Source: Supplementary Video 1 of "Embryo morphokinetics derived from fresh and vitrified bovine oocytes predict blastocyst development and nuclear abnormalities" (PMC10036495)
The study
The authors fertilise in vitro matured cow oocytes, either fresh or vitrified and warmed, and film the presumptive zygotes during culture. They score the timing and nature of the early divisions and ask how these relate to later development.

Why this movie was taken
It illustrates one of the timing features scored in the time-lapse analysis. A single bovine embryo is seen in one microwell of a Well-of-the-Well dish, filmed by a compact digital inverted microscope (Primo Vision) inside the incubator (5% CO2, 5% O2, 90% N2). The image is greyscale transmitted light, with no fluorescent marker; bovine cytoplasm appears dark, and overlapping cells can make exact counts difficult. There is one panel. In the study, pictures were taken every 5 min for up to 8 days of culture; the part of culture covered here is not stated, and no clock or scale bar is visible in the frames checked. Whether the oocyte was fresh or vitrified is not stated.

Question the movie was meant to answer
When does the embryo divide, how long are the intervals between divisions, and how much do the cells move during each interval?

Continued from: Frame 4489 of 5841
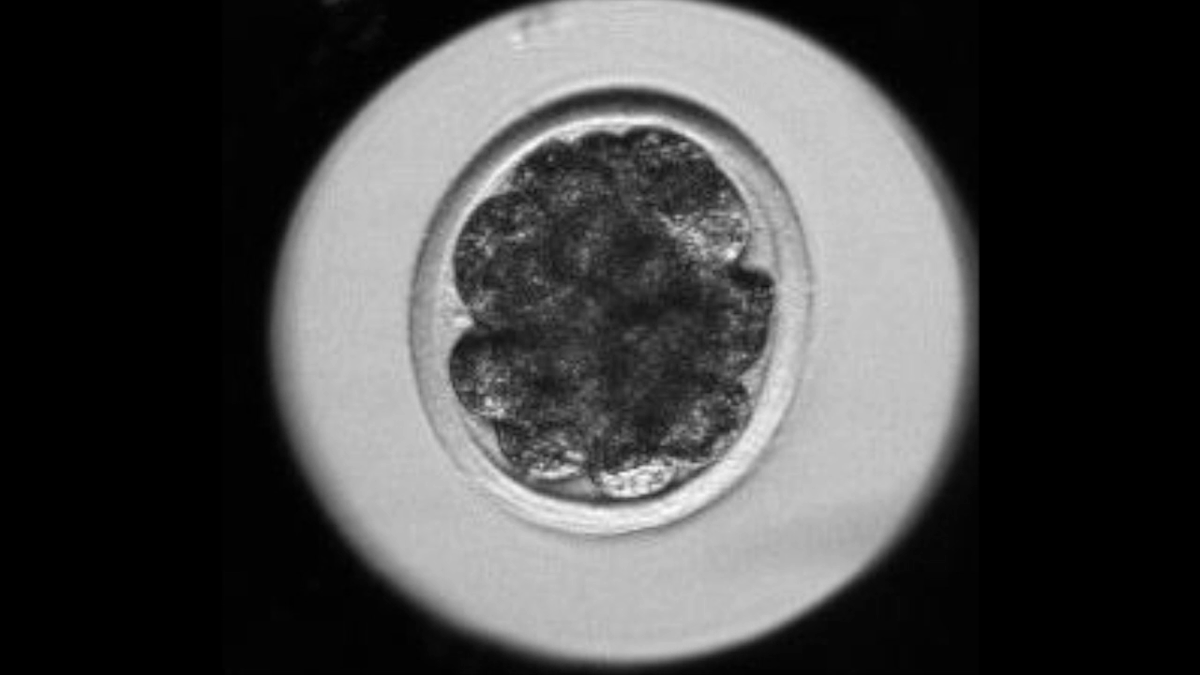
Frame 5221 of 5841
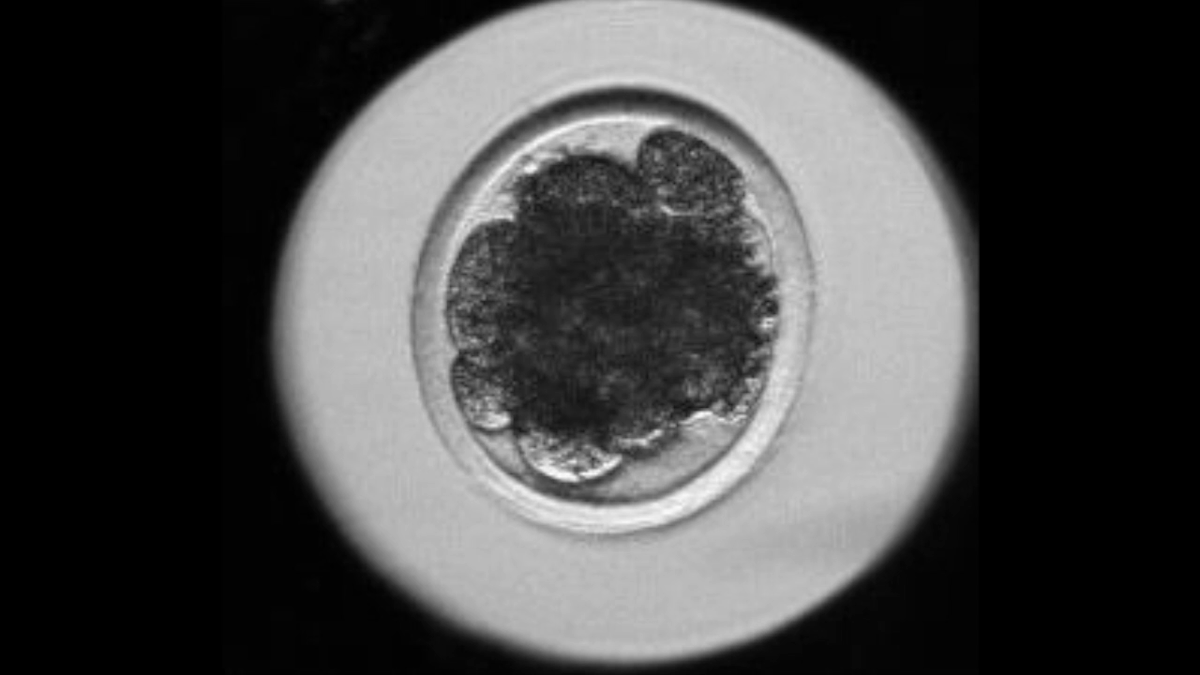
The embryo keeps moving its cells but is only partly compacting: much of it has drawn into a dense central mass while several rounded blastomeres remain outside. The new lobes at one end first merged into a smoother outline as small lobes surfaced opposite, possibly from further division. The mass then withdrew from the zona along one side, leaving a straight edge and a perivitelline gap that persisted. Late on, the centre darkened and its internal borders faded, while at least four or five lobes stood out around it.

E-cadherin adhesion and cortical tension probably hold the core together, and cells with weak adhesion or abnormal chromosomes may be excluded, as reported in other mammalian embryos. Stacking in depth could also darken the core. One flank has become ragged and granular, perhaps from blebbing or fragmentation, so early degeneration is possible.

If playback is uniform, the first embryo had compacted smoothly and begun to expand by a similar time after its lag. Here no cavity or zona stretching appears, consistent with the announced failure to form a blastocyst.

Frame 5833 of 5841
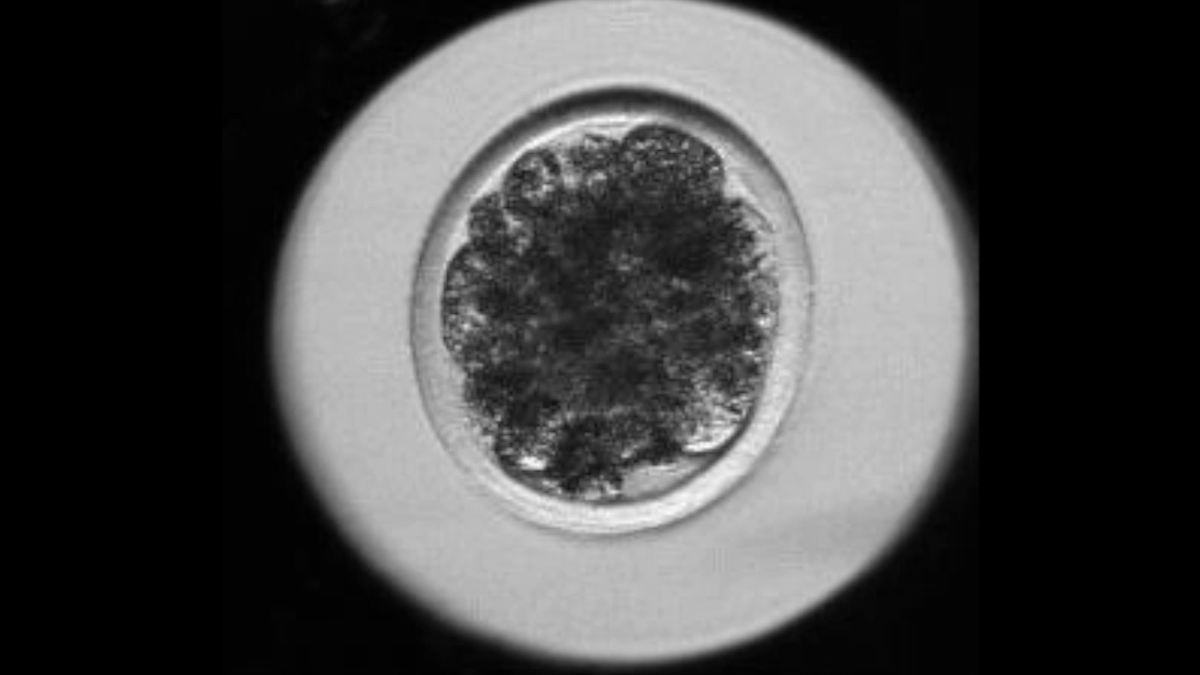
The embryo has failed to turn its partial compaction into a blastocyst and now looks to be degenerating. Early on, the straight edge facing the perivitelline gap broke up as a rounded lobe and a ragged, dark granular cluster pushed into it; the cluster stayed there, probably fragments or dying cells. On the opposite side, small lobes surfaced beside a persistent larger one, from late division, fragmentation or cells shifting in depth. The dense core then loosened into coarse, mottled cytoplasm and most cell borders blurred, so that core was not lasting compaction.

Clumped lipid and ragged margins fit failing membranes and cytoskeleton, though no lysis is visible and viability was not tested. No cavity forms and the zona has not stretched, so there is no sign of a sealed, fluid-pumping trophectoderm.

Across these three embryos, a lag accompanied division beyond the arrest stage but did not guarantee a blastocyst. The third embryo's multipolar first cleavage could have left chromosome errors that later blocked adhesion and lineage formation, but that remains a guess.

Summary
The movie follows three bovine embryos in succession. Each partitions one egg's cytoplasm within its zona, probably on maternal products until major genome activation, which in cattle occurs around the 8- to 16-cell stage.

The first embryo began its first three cleavages at about frames 146, 296 and 416. It paused until about 1061, divided again, started a fifth round near 1346, compacted by 1837 and became an expanded blastocyst by 2185, collapsing and refilling twice on the way (1921, 2061). This implies that its outer cells formed a sealed epithelium that pumped fluid and could reseal.

The second went directly to at least three cells (2381–2411), divided again at about 2595, and showed no lasting new furrow through 3373. The third ruffled its membrane (3521), then also divided multipolarly (from 3551), and divided again at about 3696 and 3796. It paused until about 4400, divided again, partly compacted by 5221 and looked degenerate by 5833.

The first and third records span about 2,200 and 2,400 frames, roughly eight days of 5-min pictures. One frame may therefore equal one picture, but this is not confirmed.

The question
The movie answers this partly. Division order and relative intervals are clear; exact times and cell counts are not. The first embryo's intervals were about 150, 120, 645 (the lag) and 285 frames, perhaps 12.5, 10, 54 and 24 h. The third's were about 150, 100 and 605. In other bovine embryos the second and third cycles last about 9 and 8 h and a fourth-cycle lag about 41 h (PMC3348877): similar proportions, shorter times. The second embryo waited about 215 frames before its second cleavage, then at least 770 without another.

Blastomeres moved abruptly at divisions and little during most of the lag, although the third embryo's cells loosened and shifted. In the first embryo movement increased after the lag. The arrested embryo's cytoplasm became stiller than that of either lagging embryo. Three embryos cannot establish whether a lag predicts development.

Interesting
First, the third embryo paused at a higher cell number than the first after a multipolar cleavage, yet at a similar time: cleavage resumed about 915 frames after first cleavage in the first embryo and 855 in the third. The lag may follow elapsed time or cycles rather than cell number. In cattle, lags starting with 4 to 16 cells end at similar times (PMC3348877). Confidence is moderate, because counts are uncertain. Nascent-RNA labelling with live nuclear imaging, comparing bipolar and multipolar embryos, would test this.

Second, cells or fragments outside the first embryo's compacting mass (1837) lost their separate outline as it expanded (1849–2185). Compaction might exclude abnormal cells, with some later rejoining or being covered. That the outline was lost is fairly certain; its meaning is not. Membrane-labelled lineage tracing and single-cell sequencing would distinguish these.

Third, the second embryo's fine cytoplasmic texture changed only about half as much between frames after its last division as before, whereas lagging embryos stayed livelier. Internal motion might separate arrest from lag before cleavage resumes. Confidence is low, since focus and contrast differ between records. Droplet tracking in many embryos, with ATP and actin reporters, would test it.

